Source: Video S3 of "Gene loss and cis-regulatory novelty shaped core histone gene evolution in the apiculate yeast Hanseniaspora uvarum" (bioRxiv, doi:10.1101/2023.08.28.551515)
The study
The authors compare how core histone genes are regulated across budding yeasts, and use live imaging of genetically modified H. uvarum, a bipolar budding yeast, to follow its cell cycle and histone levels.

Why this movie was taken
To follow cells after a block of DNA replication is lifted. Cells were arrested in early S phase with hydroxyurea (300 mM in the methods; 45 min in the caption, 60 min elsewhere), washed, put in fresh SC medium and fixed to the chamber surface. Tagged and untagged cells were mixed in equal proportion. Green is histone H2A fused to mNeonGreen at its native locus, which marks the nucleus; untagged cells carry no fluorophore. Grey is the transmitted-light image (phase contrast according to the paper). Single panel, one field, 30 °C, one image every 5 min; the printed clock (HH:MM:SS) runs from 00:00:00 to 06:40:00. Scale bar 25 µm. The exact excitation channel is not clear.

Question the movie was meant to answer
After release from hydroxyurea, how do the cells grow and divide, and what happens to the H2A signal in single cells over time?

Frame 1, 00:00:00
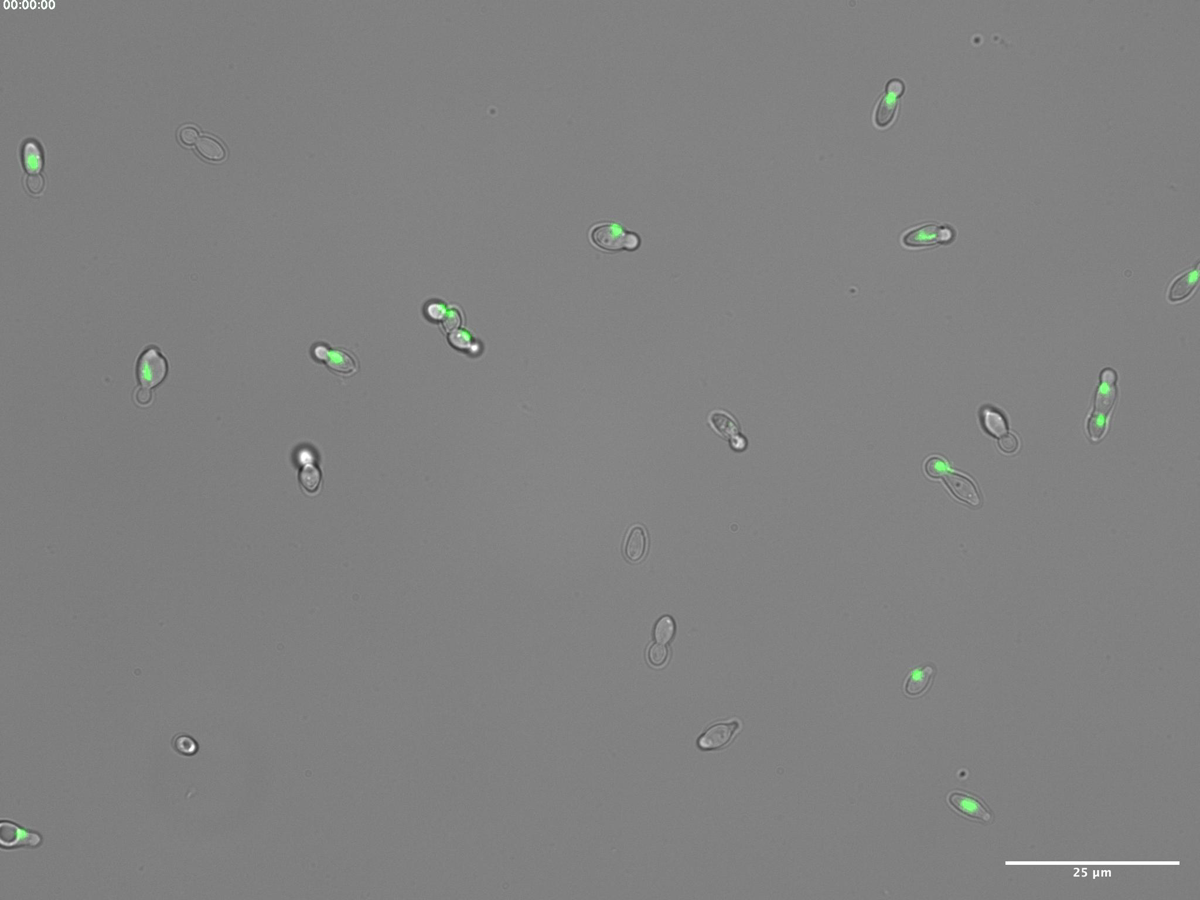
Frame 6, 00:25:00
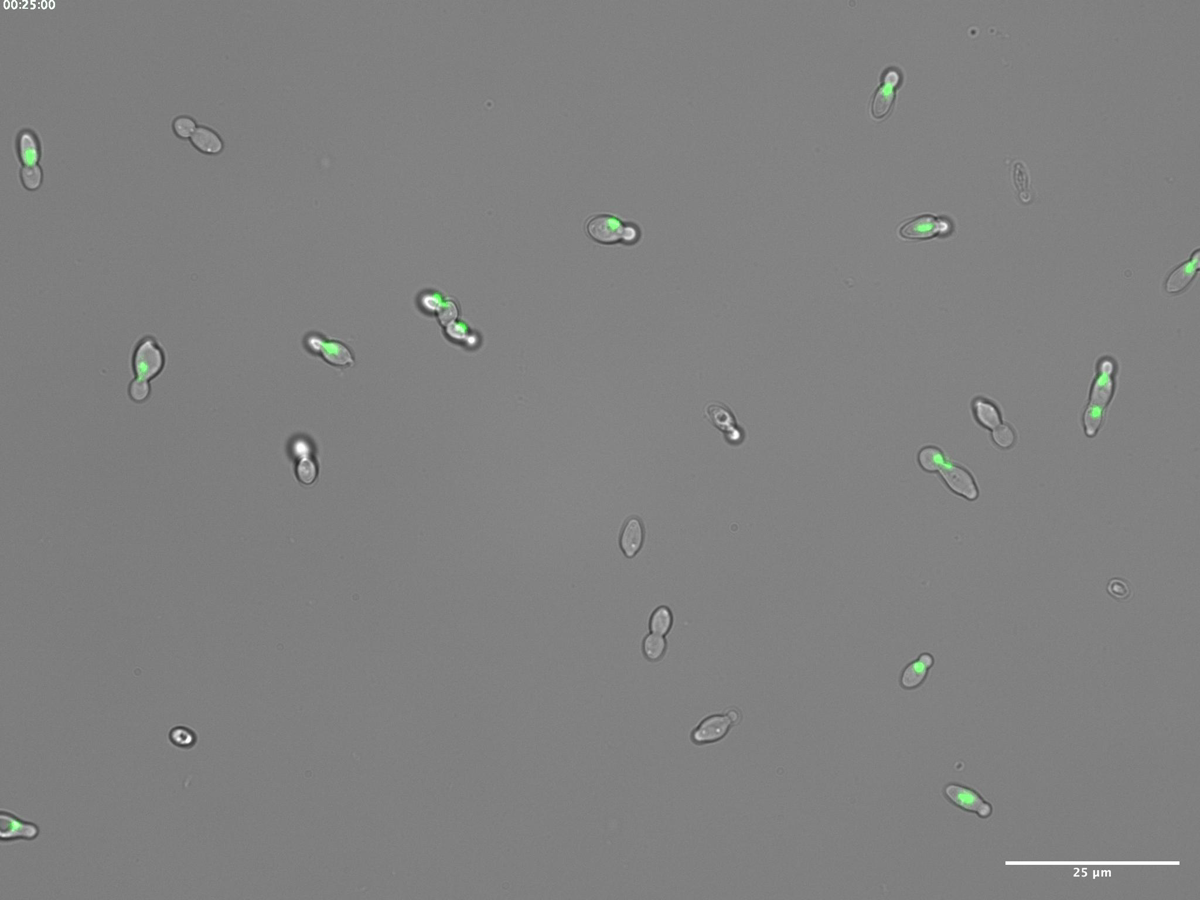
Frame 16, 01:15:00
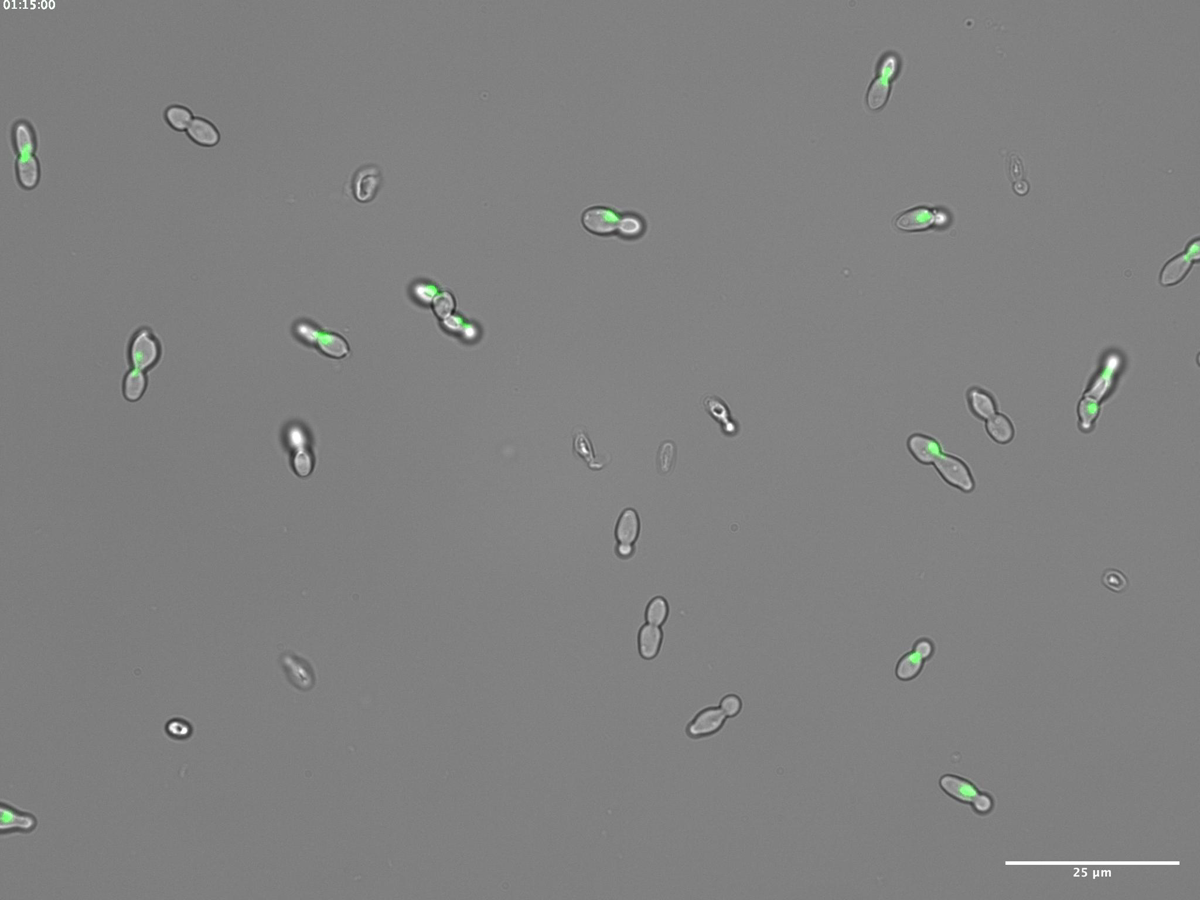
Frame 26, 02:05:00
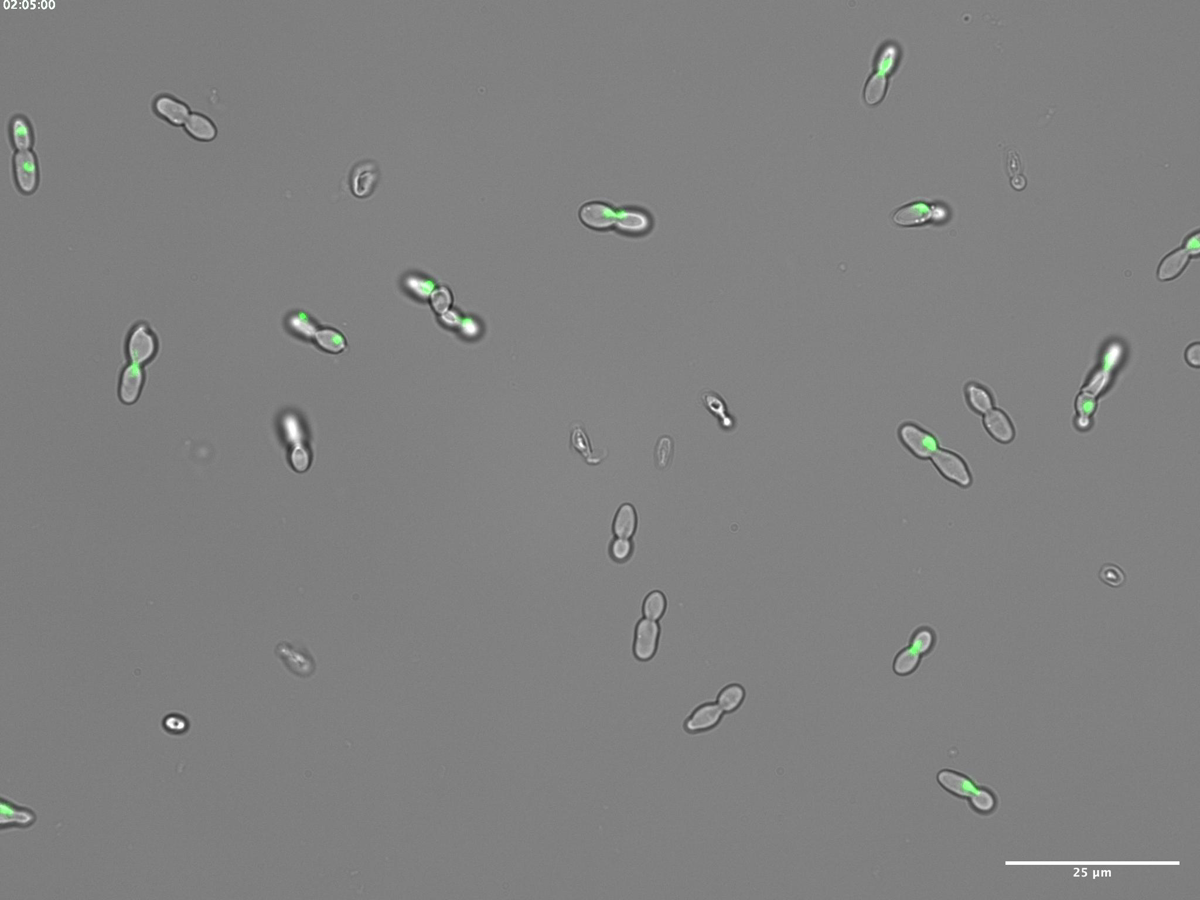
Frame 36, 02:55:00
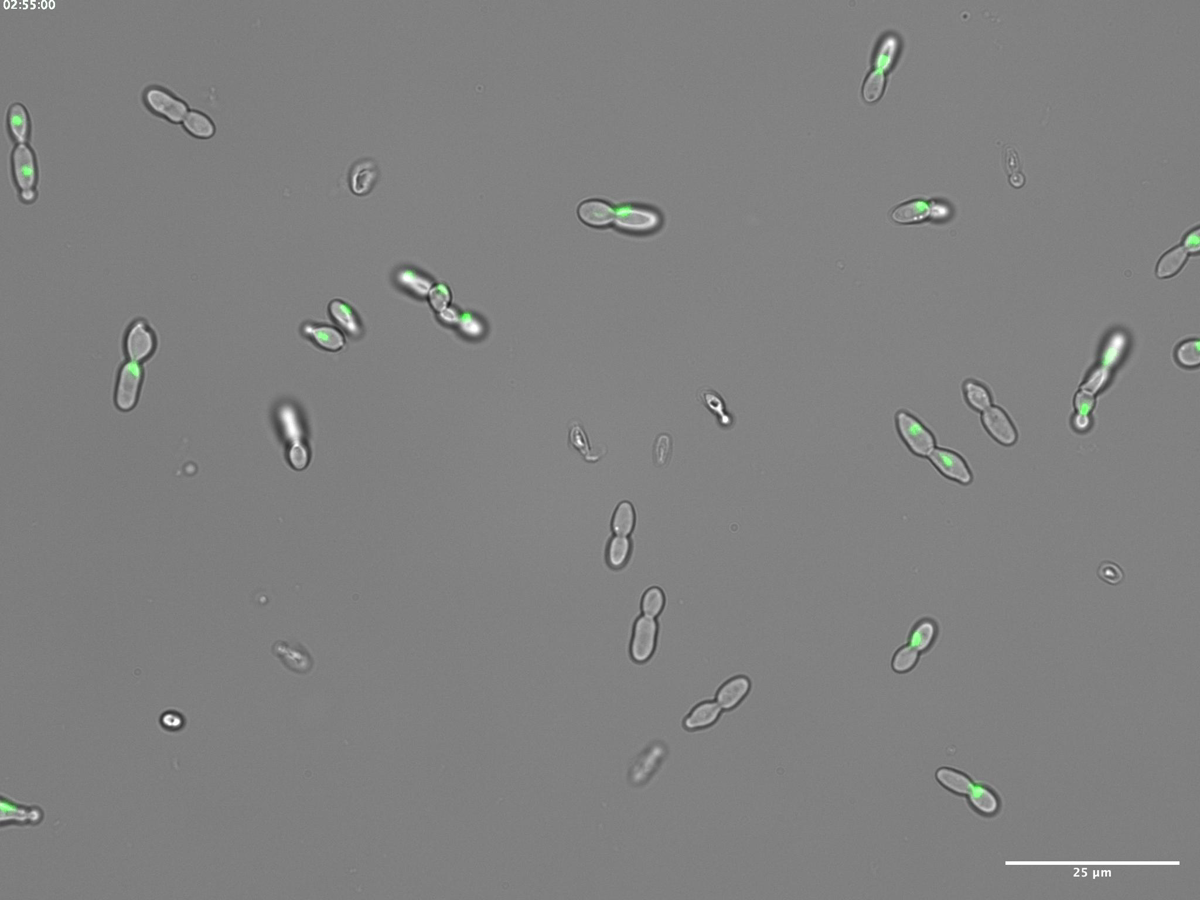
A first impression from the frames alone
Nuclear H2A stays flat through the interval in which blocked cells should be finishing replication. Seen: buds enlarge and nuclei move to necks, but tagged nuclei do not visibly brighten before they divide. The earlier field total stayed within several percent up to 02:05. Established: finishing S phase should need roughly a second genome's worth of core histones. Inference: nuclei may already have been loaded with H2A during the block because synthesis was not shut off. Alternatively, replication had not progressed by 02:05, or replication was nearly complete at washout. The first option would mean histone supply is weakly coupled to replication in this yeast, unlike the repression known in S. cerevisiae. Clipping in the brightest nuclear areas could hide a modest rise.

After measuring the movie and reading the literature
Histone level stays flat after replication block lifts
In 12 of 12 measurable nuclei of this yeast, tagged histone H2A rose by less than a quarter between release from a DNA-replication block and the first division; the authors already report and plot this as a main result.

A cell that copies its genome needs about a second genome's worth of core histones. The first reader noticed that nuclei of H. uvarum released from hydroxyurea do not brighten before dividing. That is correct, and the authors already report it.

What cannot be tested comes first. The movie has no DNA signal, no frames before or during the block, and no bleaching control. It therefore cannot show when H2A was loaded, nor why.

Of 15 tracked nuclei, 12 gave a usable first anaphase. In 12 of 12, H2A just before anaphase was less than 1.25 times the value just after washout; 9 of 12 stayed within 15%. The median ratio was 1.005 (95% 0.93-1.11). Clipping in the composite hardly matters. A nucleus that seemed to double was cut by the image edge.

The measure can see large changes. At anaphase, 9 of 12 nuclei dropped to 0.39-0.60; three dropped too far, a sign of tracking or focus failure. In unblocked Video S2, 4 of 4 nuclei rose about 2-3x before anaphase. One control is weak: in the hydroxyurea movie, second cycles rose at least 1.25x in only 5 of 7 usable nuclei and never doubled.

The best explanation is loading before or during the block. The paper's flow cytometry is the main support: DNA is near 1n in hydroxyurea and 2n within an hour, while H2A barely moves. Yet the H2A peak sits between the 1n and 2n marks, so loading looks partial. Modest synthesis masked by bleaching survives as a rival: a 1% loss per frame would hide a 1.35-fold synthesis. Post-anaphase signals mostly hold or rise, which argues against strong bleaching without excluding it.

The paper states the result and plots it in Fig. 5C-G, and the published version repeats it (PMC10917516). S. cerevisiae does the opposite at the mRNA level (PMC8551654); that paper finds repression intact without Hir1, so the proposed role of HPC2 loss is less secure than the observation.

Two mismatches remain. First anaphase comes at a median 3.0 h on the printed clock, later than the paper's 1-2 h. And the second peak is lower than the first in 7 of 7 nuclei, whereas Fig. 5F has it higher; bleaching is a likely but untested reason. Neither overturns the result. The finding is real, and not new.

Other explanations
1. Modest synthesis after release masked by photobleaching (about 20-25%). FOR: peak2/peak1 is 0.61-0.71 in 7 of 7 usable nuclei and second cycles never double; a loss of 0.5, 1 or 1.5% per frame would hide a 1.18x, 1.35x or 1.59x synthesis. AGAINST: after first anaphase 9 of 11 nuclei hold or rise and median slope is +0.45% per frame (the one large negative slope is a failing track), although new synthesis may offset loss there too; no obvious loss in Video S2; flow data, free of cumulative bleaching, also change little.
2. Replication not yet progressed by 02:05 (about 5%). FOR: slow division on the printed clock. AGAINST: 3 of 12 nuclei divide by frame 28, and all 12 reach anaphase later without a prior 1.25x rise.
3. Replication nearly done at washout (under 5%). AGAINST: 1n DNA peak in Fig. 5B, though the caption gives 45 min arrest against 60 min in the flow data.
4. Clipping or defocus alone (under 5%). Both occur, but 9 of 12 anaphase drops are read as about half and inpainting changes little.

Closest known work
PMC10917516 (Genetics 2024, published version of this preprint; opened in part): same experiment, same result, now Fig. 6. Nothing is left as new in the finding.
PMC8551654 (Bhagwat et al. 2021; opened in part): S. cerevisiae represses histone mRNAs in hydroxyurea through Rad53 and removal of Spt10/Spt21 from promoters; opposite behaviour, mRNA not protein. It reports hir1 deletion still competent for the repression, which weakens the HPC2-loss idea.
PMC11535423 (EMBO J 2024; search result only, a check, not opened): histone transcript and protein decoupled across nutrients, a different sense.

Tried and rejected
Clipping as the cause. Nucleus 14 as a true doubling (edge-cut). Defocus as a general cause (explains some decliners). Repeated frames. My earlier '10 of 10' for lower second peaks: cut to 7 of 7 after viewing showed nucleus 8's second anaphase was a false call and 4 and 9 were unreliable. My earlier 'exact halving': cut to 9 of 12. Post-anaphase slope as a bleaching test: inconclusive, since synthesis may offset loss. Two-fold clock error: possible, not proven.

